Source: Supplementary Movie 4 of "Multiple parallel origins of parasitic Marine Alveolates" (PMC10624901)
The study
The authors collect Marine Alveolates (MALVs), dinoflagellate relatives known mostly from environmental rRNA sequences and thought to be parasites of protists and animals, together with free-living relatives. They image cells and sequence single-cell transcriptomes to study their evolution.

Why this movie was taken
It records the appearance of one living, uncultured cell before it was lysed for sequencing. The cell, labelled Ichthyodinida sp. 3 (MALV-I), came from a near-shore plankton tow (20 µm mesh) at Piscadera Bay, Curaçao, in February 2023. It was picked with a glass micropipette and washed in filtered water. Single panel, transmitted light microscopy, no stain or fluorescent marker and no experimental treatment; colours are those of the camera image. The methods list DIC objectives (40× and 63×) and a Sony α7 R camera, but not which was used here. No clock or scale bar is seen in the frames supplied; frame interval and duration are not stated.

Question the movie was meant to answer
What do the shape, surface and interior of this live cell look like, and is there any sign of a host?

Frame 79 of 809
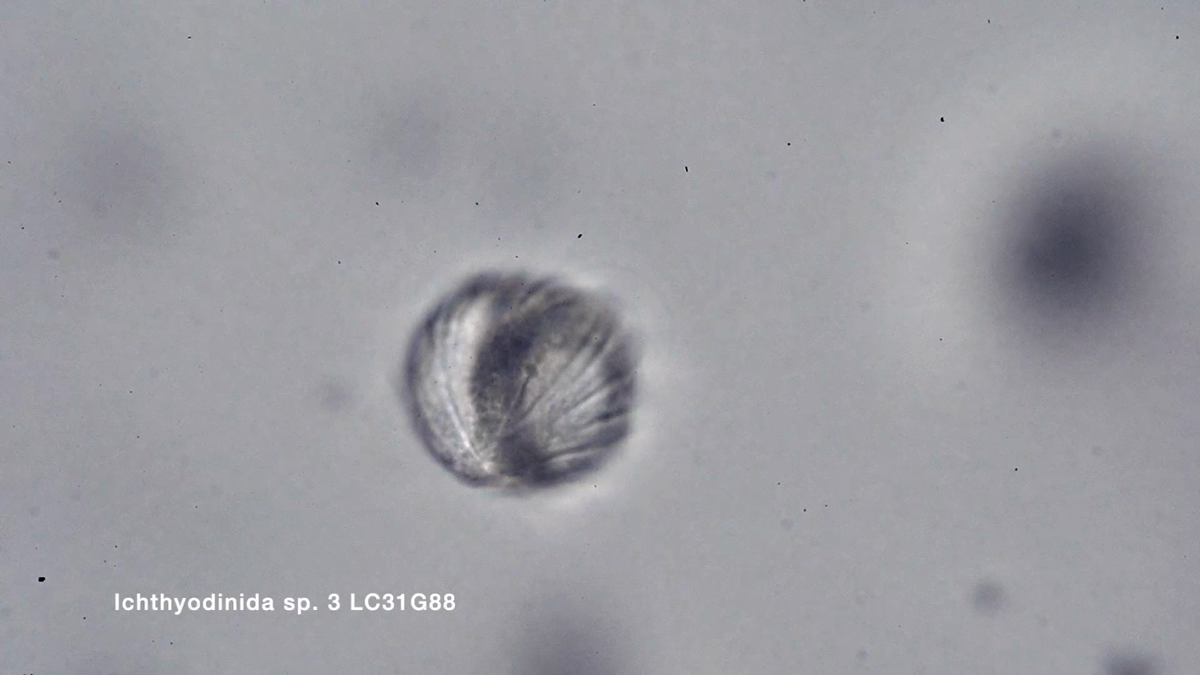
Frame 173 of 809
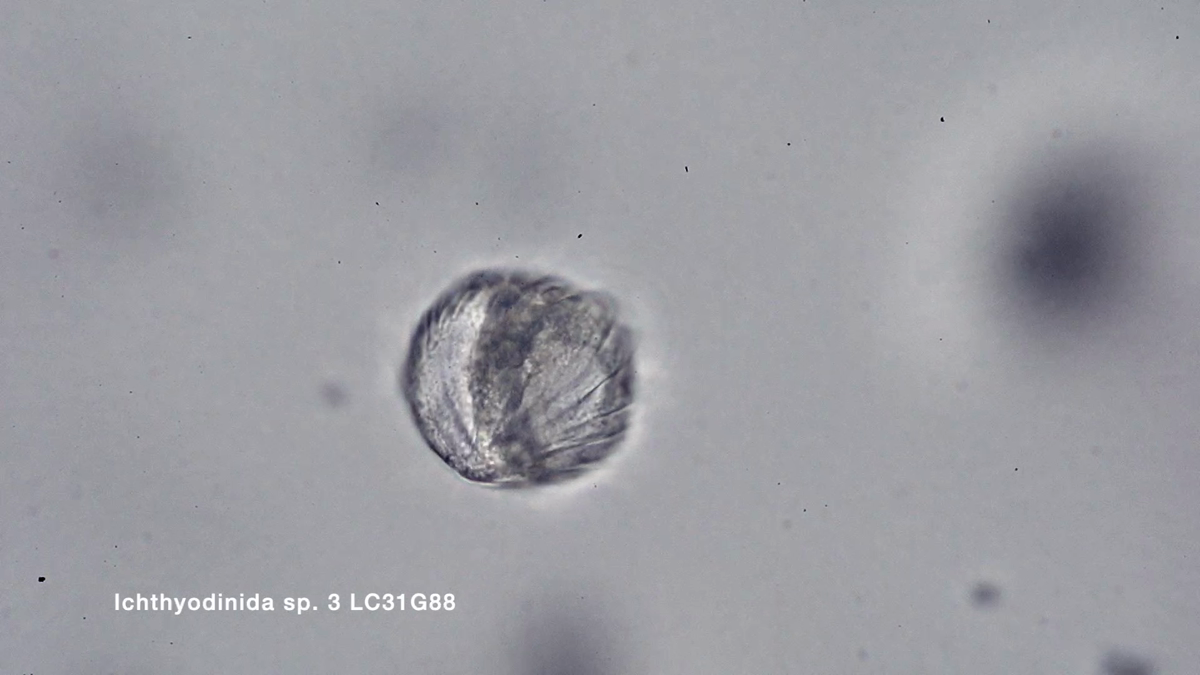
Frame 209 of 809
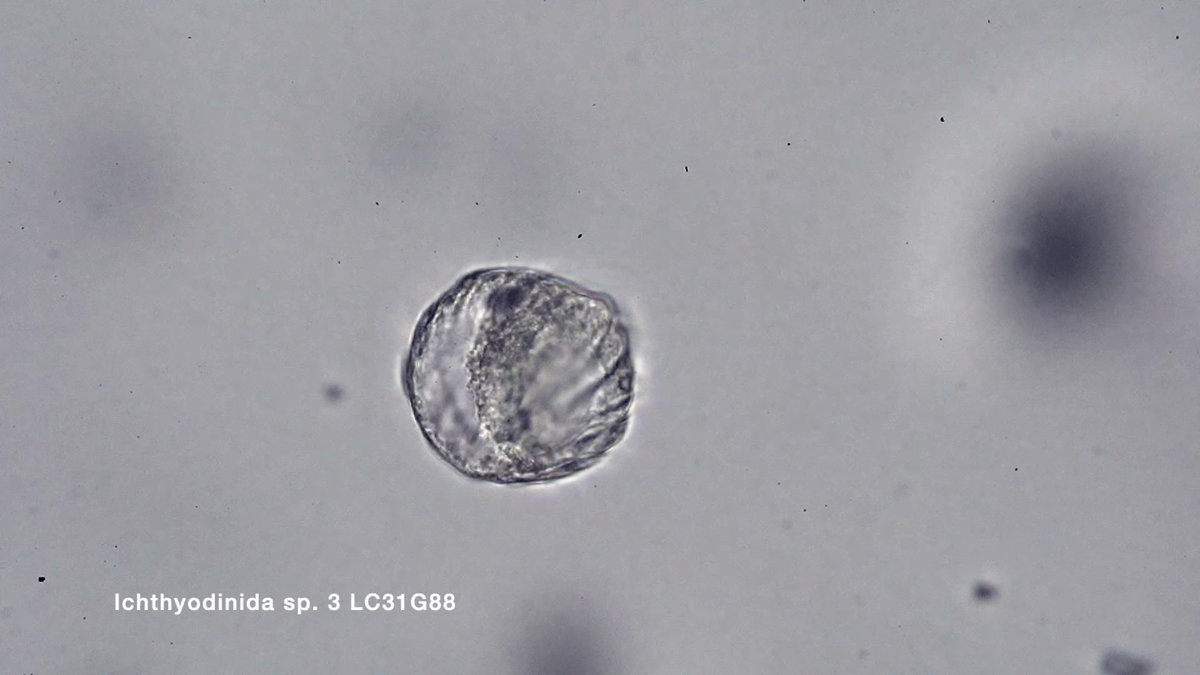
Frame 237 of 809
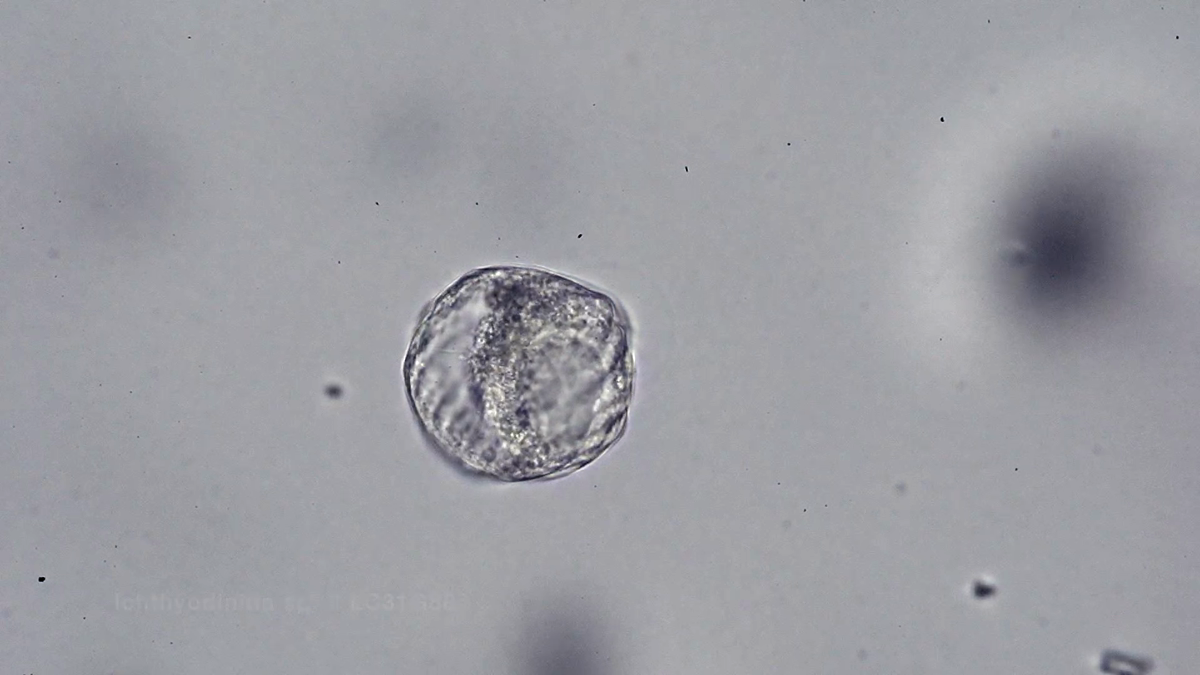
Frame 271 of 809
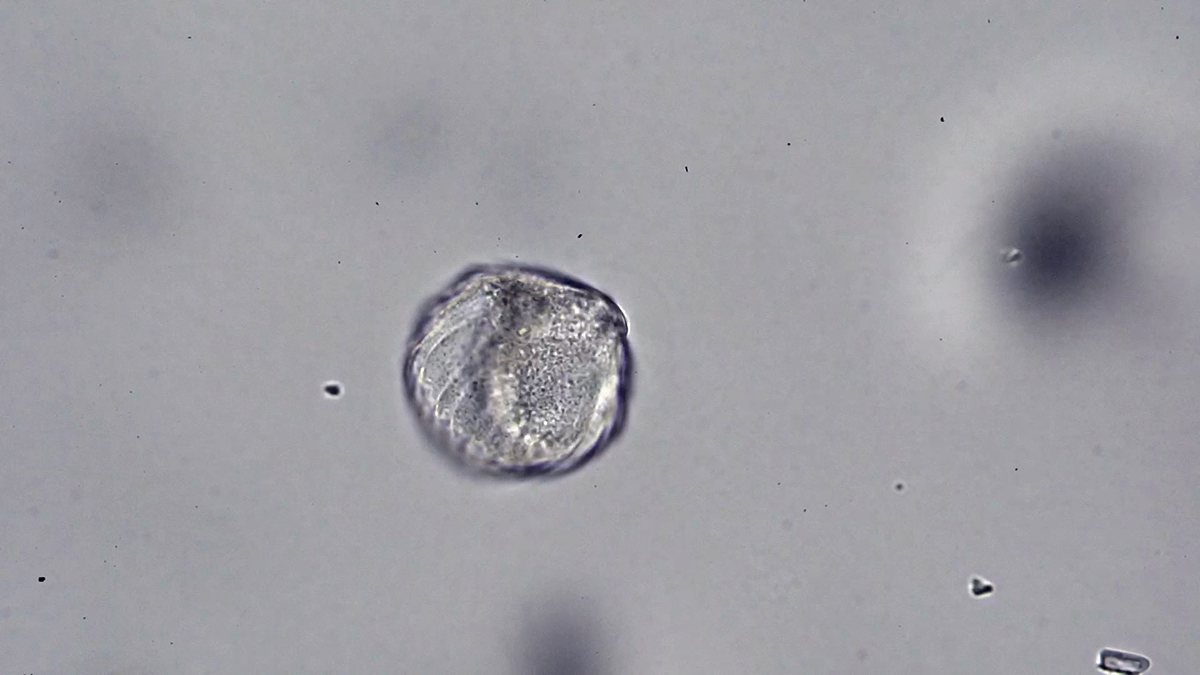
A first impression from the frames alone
The two fold sets may be one pole-to-pole meridian system on a tilted axis. Frames show near-face folds converging on one pole, and deeper-face ridges on the opposite flank trending towards the dark-body end. Both sets lean the same way in projection. By geometry, a simple helix round an axis lying in the image plane would lean opposite ways on its front and back faces. The same lean on diagonally opposite quadrants is what meridians would give if one pole lay on the near face and its antipode on the deeper face at the dark-body end. The notes left pole-to-pole folds, a spiral cortex and slack gathered at an attachment as equal options; this geometry weakens a simple in-plane spiral. Inference: an ordered bipolar cortex, which would be notable in a group known mainly from sequences. Some free-living dinoflagellates, such as Gyrodinium, carry pole-to-pole surface striae, so this could be an inherited cortical pattern, or the visible covering could be that of a striated host. A slack envelope pinched at two ends would wrinkle similarly.

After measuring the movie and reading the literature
Parasite's surface grooves may share one axis
In one round marine parasite cell, the grooves on both faces can be drawn as lines of longitude from a single pole, but they do not meet again at the opposite pole, the match could be chance, and the authors had already described the grooves as running towards a centre.

The tests that would settle this claim are missing or go against it. No fold could be followed from one face to the other, no sibling cell exists, and nothing can be said here about microtubules or swelling. The test for a second pole came out negative.

The movie focuses up and down through one rounded MALV-I cell. One face carries folds fanning from a point near the lower edge; the other carries oblique ridges on the left flank. Both return in later focus passes, so they are structures.

The first reader proposed one pole-to-pole system on a tilted axis. Fitted separately on a sphere, the fan and the ridges choose axes 15-18 deg apart, with 7-8 deg median error. Assigning the ridges to the wrong face gives 65-87 deg. A helix around an axis in the image plane fits poorly (20.6 deg at best against 8.7), so that part of the argument stands; a tilted spiral of 5-15 deg pitch fits as well as meridians.

The shared axis is nevertheless only suggestive. Turning the ridges by an arbitrary angle gives an equal match in 10-14% of trials. Frame 739 alone is 34-37 deg off. The fan-only axis predicts ridges at 16.4 deg, and 11% of random axes do better. The two sets occupy nearly separate longitudes.

"Bipolar" is not supported. With the rim excluded, the cap at the visible pole fits at 11 deg, whereas the antipodal cap misfits at 45-55. Granular texture there could hide faint folds. Ridges follow the axis past the equator to about 120 deg; beyond that the fit decays.

The ordinary reading is strong. The paper reports "clear centripetal grooves and ridges" on this cell and treats such grooves as common in mature MALV-I trophonts. Grooves running to a centre, seen obliquely, are meridians near that centre. Movie 2 looks comparable by eye, though my measurement there failed. A striated host is unlikely, since no potential host sequence was found. A slack, pinched envelope remains possible.

What goes beyond the paper is small: its Fig. 2e shows only the ridge face, and spacing implies roughly 21-45 grooves, a model-dependent range that includes the ~30 of E. melo, where the authors gave no count. The Euduboscquella descriptions were not open to me, so even this may be known.

Verdict, for one cell: observation confirmed; single axis plausible, pole-to-pole continuity not shown; low interest.

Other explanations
1. Pole-to-pole meridians with a second convergence. For: ridges follow the axis past the equator. Against: antipodal cap misfits at 45-55 deg while the same measure finds the visible pole at 11; granular texture there could hide faint folds. About 0.08.
2. Two separate fold sets, matching by chance. For: 10-14% null, no overlap in azimuth. Against: low residual on one axis, wrong-face control. About 0.2.
3. Helix. Axis in the image plane: disfavoured, 20.6 deg at best against 8.7. Tilted spiral with 5-15 deg pitch: 8.3, 8.8, 9.2, inseparable from meridians. About 0.3, as a modifier of the best explanation.
4. Slack or collapsed envelope gathered at a pinch. For: angular outline; would also make meridians. Needs osmotic swelling or EM, which cannot be run here. About 0.15, overlapping with the others.
5. Striated host. Against: no potential host sequence, no second envelope seen. About 0.03.
6. Optical artefact. Against: recurs over focus levels and passes. Below 0.03.

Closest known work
PMC10624901 (opened) is the nearest: same cell, centripetal grooves, comparison with Euduboscquella. Left as new: only the estimate that the far-face ridges fit the fan's axis to about 120 deg, and a rough count.
PMC10464665 (opened): only cites Euduboscquella costata, no groove description.
PMC7253595 (search result, not opened): sequence ecology, no morphology in its abstract opening.
The Euduboscquella descriptions cited by the paper (Yoo et al.; E. melo, E. nucleocola) were not found in ten searches and not read, so the geometry may already be in print.

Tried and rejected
- First crop cut off the top of the cell; redone.
- Helix in the image plane disfavoured; shallow tilted helices not separable.
- Wrong-face control: agreement lost, 65-87 deg.
- Arbitrary-lean null: 10-14% match as well. Dropping frame 739 does not rescue it (12%).
- Antipode test: my first binned version was contaminated by the rim and did not separate the poles at the very centre (15.9 against 18.5 deg); with the rim cut it does, against the bipolar idea.
- Extent of 120-135 deg, as first written, narrowed to about 120.
- Movie 2 radial test failed (DIC shear), not used.
- Fits to all pixels are worse than on the chosen patches; the patches were hand-chosen.
- Not run or not possible: tracing one fold over the limb, sibling cells, EM, tubulin stain, osmotic swelling.

